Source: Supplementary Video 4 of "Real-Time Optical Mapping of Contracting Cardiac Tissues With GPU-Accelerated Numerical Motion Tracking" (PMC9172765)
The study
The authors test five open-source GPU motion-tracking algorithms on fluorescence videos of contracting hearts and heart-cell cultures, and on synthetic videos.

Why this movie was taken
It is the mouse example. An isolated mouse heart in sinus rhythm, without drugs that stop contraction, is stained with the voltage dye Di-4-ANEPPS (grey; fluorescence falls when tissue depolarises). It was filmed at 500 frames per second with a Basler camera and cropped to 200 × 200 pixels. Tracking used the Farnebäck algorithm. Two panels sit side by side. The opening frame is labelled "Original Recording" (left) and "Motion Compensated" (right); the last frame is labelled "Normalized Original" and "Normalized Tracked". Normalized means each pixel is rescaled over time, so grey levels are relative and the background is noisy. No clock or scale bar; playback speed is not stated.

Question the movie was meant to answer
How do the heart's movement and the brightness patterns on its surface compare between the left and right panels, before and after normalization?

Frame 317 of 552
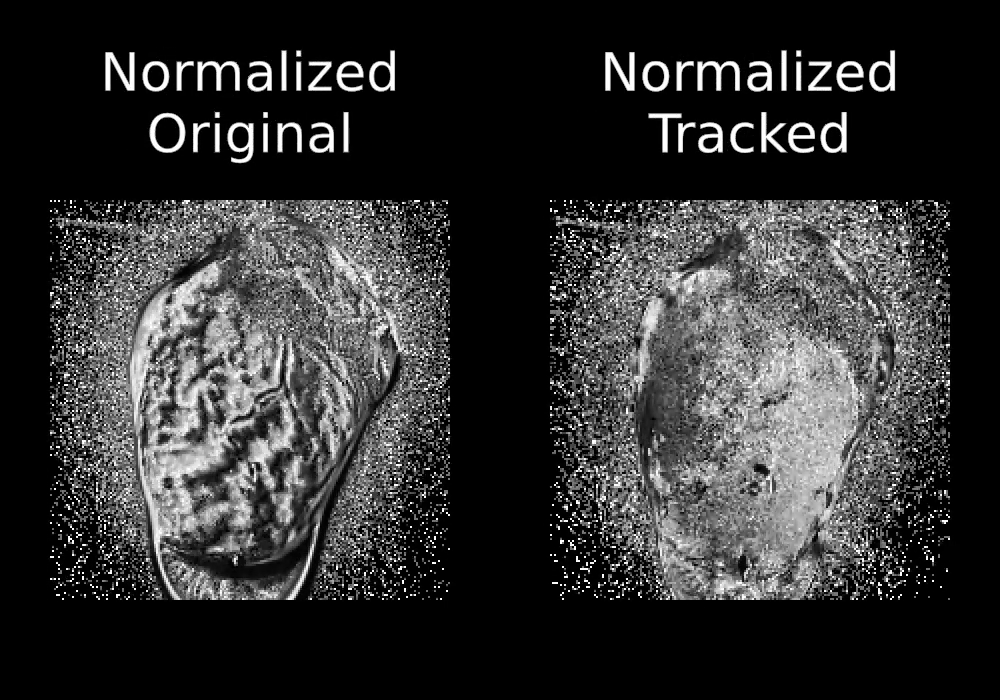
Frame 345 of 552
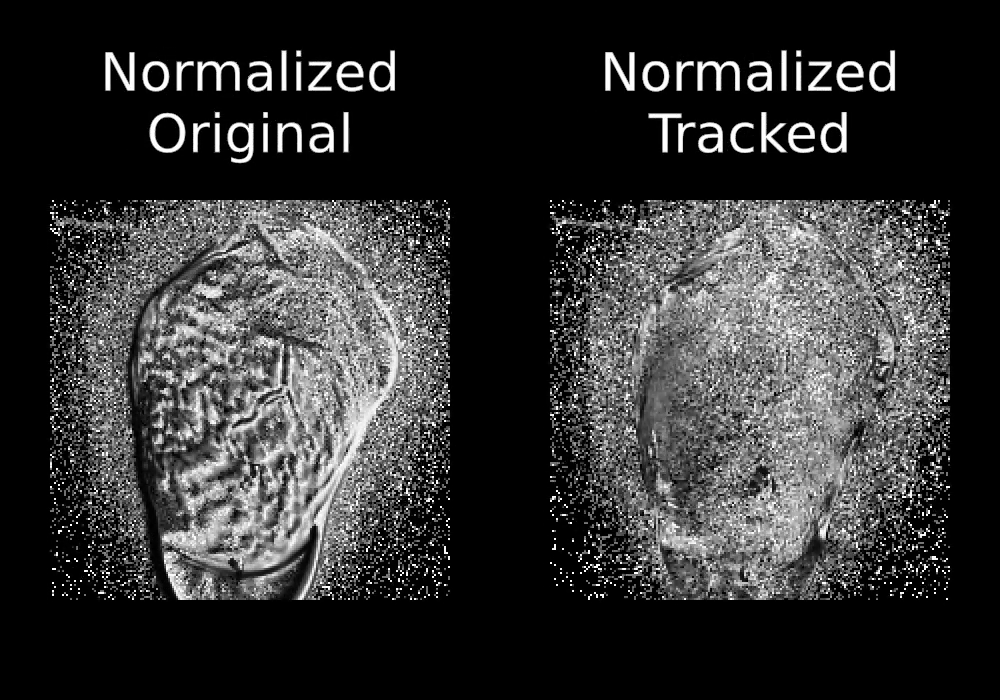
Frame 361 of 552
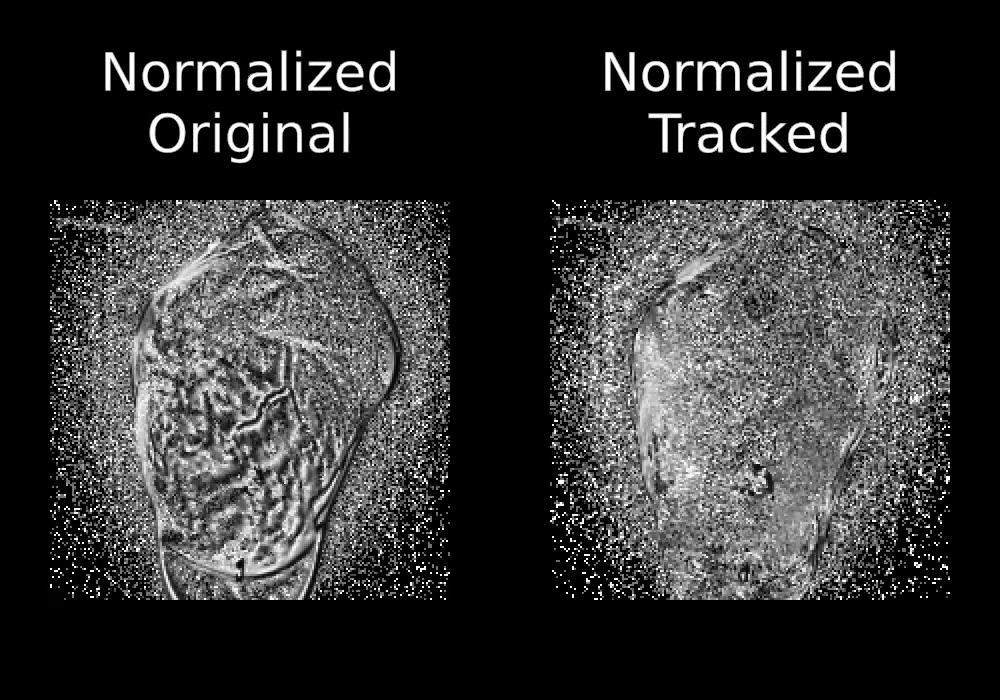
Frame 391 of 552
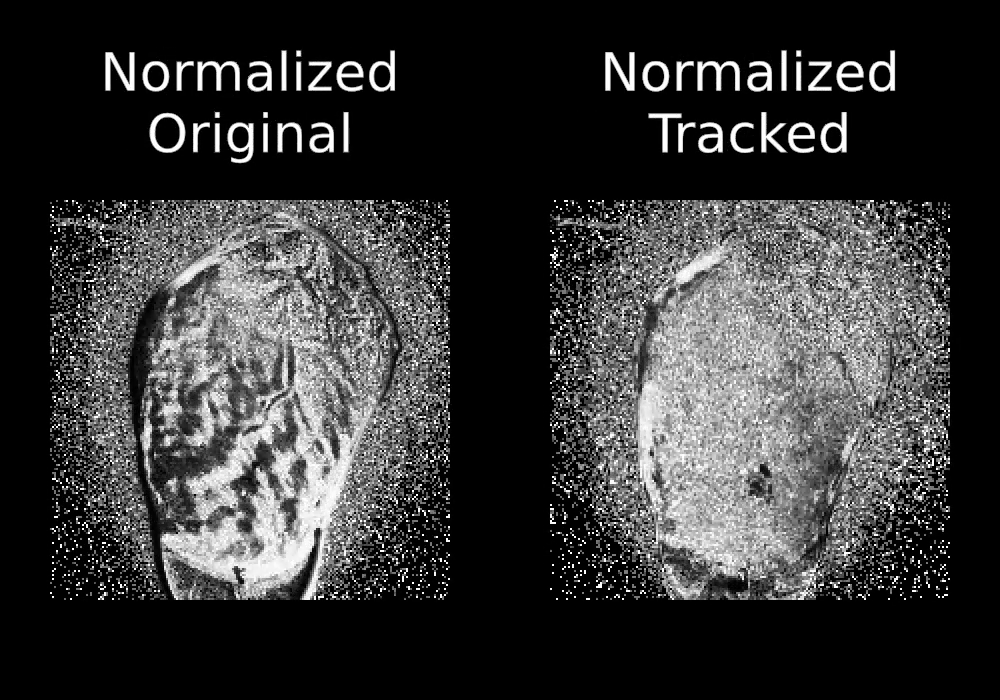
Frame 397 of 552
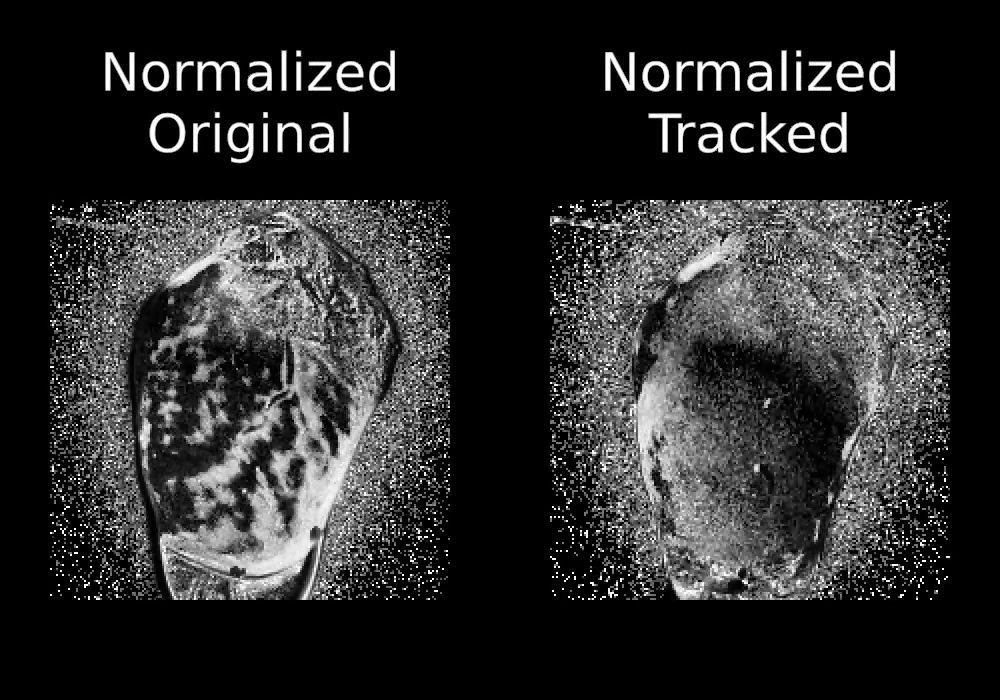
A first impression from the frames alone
Basal tissue fires twice per ventricular beat: probable 2:1 atrioventricular conduction in a heart described as in sinus rhythm. Frames: brief darkening at about 310, 358-359, 407, 455-456 and 504, spaced 48-49 frames, against ventricular fronts 97 frames apart (298, 395, 492). The diastolic events at 358-359 and 455-456 come while the ventricle is quiet and the base barely moves, and they also appear without tracking. Established knowledge: the dye darkens on depolarisation. Inference: atrial tissue, with alternate impulses conducted after a constant 37 frames (74 ms if movie frames match recorded ones). The background mentions sinus rhythm only, not block. The implied atrial rate near 620 per minute is fast for an isolated heart, which is the main weakness.

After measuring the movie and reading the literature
Mouse heart's upper tissue fires twice per beat
In one filmed mouse heart described as in normal rhythm, tissue at the top of the heart, probably an atrium, fires evenly at twice the rate of the ventricles, so probably only every second impulse gets through, a fault already known to be common in mouse hearts stained with this dye.

No electrogram exists for this recording, so what follows is a rhythm read from light in one heart.

The ventricles beat once every 97 movie frames, but a patch of tissue at the base darkens twice in that time. The dye dims on depolarization, so each darkening should be an activation. In Video 4, 5 of 5 predicted events are there, at 309.5, 357.5, 406.5, 454.7 and 503.5, and the untracked panel agrees within about 0.2 frame. In Video 7, mostly other beats of the same heart, there are ten events for five ventricular beats. All ten exceed the largest drop found elsewhere in five of six panels, including the untracked one, and nine of ten in the sixth. The diastolic events in Video 4 come with at most 0.05 pixel of movement, and the mid-ventricle shows nothing then.

The first reader worried about an atrial rate near 620 per minute. Figure 7E puts ventricular spikes about 0.39 s apart, so a movie frame is about 4 ms. The basal rate is then about 309 per minute, the ventricular rate about 154, and the conduction delay about 145-150 ms, long beside roughly 70 ms in another mouse study.

Two rivals remain. One is that the systolic event is the ventricular beat travelling back. Video 4 cannot tell: that delay is steady at 11.1-11.3 frames in three beats. In Video 7 the systolic event follows the basal clock (SD 0.07-0.16 frame) more tightly than the ventricle (0.32-0.39) in all six panels, but these are the same five beats. The systolic and diastolic patches are also centred about 5 pixels apart, which motion could explain but which I did not test. The other rival is complete block with a chance near-2:1 ratio. The ventricle jitters more than sampling predicts (0.36 against 0.06 frame), and its mean interval is 97.25 rather than 97.10 frames. The delay stays within about one frame over Video 7, which favours conduction, but under 2 s is short.

I favour 2:1 AV conduction at about 80%. That the tissue is atrial is inferred from position and spike shape. The cause is untested.

The paper calls this sinus rhythm and samples only ventricular regions in Figure 7; the passages, Figures 3 and 7 and the supplement mention no block. "Sinus" may still describe the atria. The phenomenon is known: AV block appeared in 6 of 9 mouse hearts loaded with this dye, most often 2:1 or 3:1 (PMC7322535). What is left is one unreported instance, useful as a caution to anyone reusing this recording.

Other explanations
1. Complete AV block with an escape rhythm running by chance near half the atrial rate, about 9%. For: ventricular jitter, 97.25 against 97.10 frames, and a delay slightly longer in Video 4. Against: the delay stays within about 1 frame over five beats in Video 7 and within 0.1 frame over two in Video 4. Under 2 s cannot exclude it.
2. Retrograde or echo atrial activation (systolic event caused by the preceding ventricular beat), about 6%. For: in Video 4 the ventricle-to-systolic-event delay is 11.1-11.3 frames (about 45 ms) in 3 of 3 beats, as steady as the basal clock, so Video 4 does not discriminate; centroids differ by about 5 px. Against: in Video 7 the systolic event follows the preceding diastolic event (SD 0.07-0.16 frame) more tightly than the ventricle (SD 0.32-0.39) in 6 of 6 panels, all of the same 5 beats, and in three ventricular regions.
3. Motion, tracking or normalization artefact, about 2%. Against: untracked, five trackers, diastolic shift at most 0.05 px. Motion may shape or shift the systolic events.
4. Ectopic or late ventricular activity at the base, about 3%. Against: no mid-ventricular deflection at event times and no spread into the ventricle seen.
5. Atrial source other than the sinus node, or vein-sleeve tissue: cannot be determined; not counted separately.

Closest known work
PMC7322535 (passages opened), nearest: isolated mouse hearts, same dye; transient or permanent AV block in 6 of 9 during loading, most commonly 2:1 or 3:1, by pseudo-ECG. Same: species, dye, pattern. Left as new: only this instance, seen optically in the base of an unparalysed heart and not reported by its authors.
PMC8222999 (passages opened): rabbit hearts, same dye, transient PQ prolongation and sporadic AV block; cites AV block in dye-loaded rat and mouse hearts. Differs: rabbit, electrograms.
PMC6117584 (passages opened): optical mapping of mouse atria and ventricles, AV delay about 70 ms; ethanol-induced complete block with atrial activity seen optically. Differs: induced and ECG-confirmed.
PMC10952556 (passages opened): review; knows of no motion correction specific to complex atrial structure. No AV block passage found.
PMC6224482 (passages opened): tracker also used on mouse hearts; no AV block found.

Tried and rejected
Peak detection at 5 SD missed the systolic events in the tracked panel; half-fall timing and a drop-versus-null test were used instead. Raw traces are too compressed for reliable period analysis. Frame-noise matching of Video 4 to Video 7 was inconclusive (best r = 0.017); the best lag would make Video 7's last beat Video 4's first, so they are not treated as independent. My first statement that both kinds of event start in the same place is narrowed: same area, centroids about 5 px apart. My first statement that systolic events lie within 0.2 frame of the midpoint holds for the tracker average; single panels reach 0.36 frame in Video 7 and 0.40 in Video 4. The 48/49 alternation in Video 4 is under one frame and not interpreted. Rabbit appendages in Video 1 were too motion-dominated.

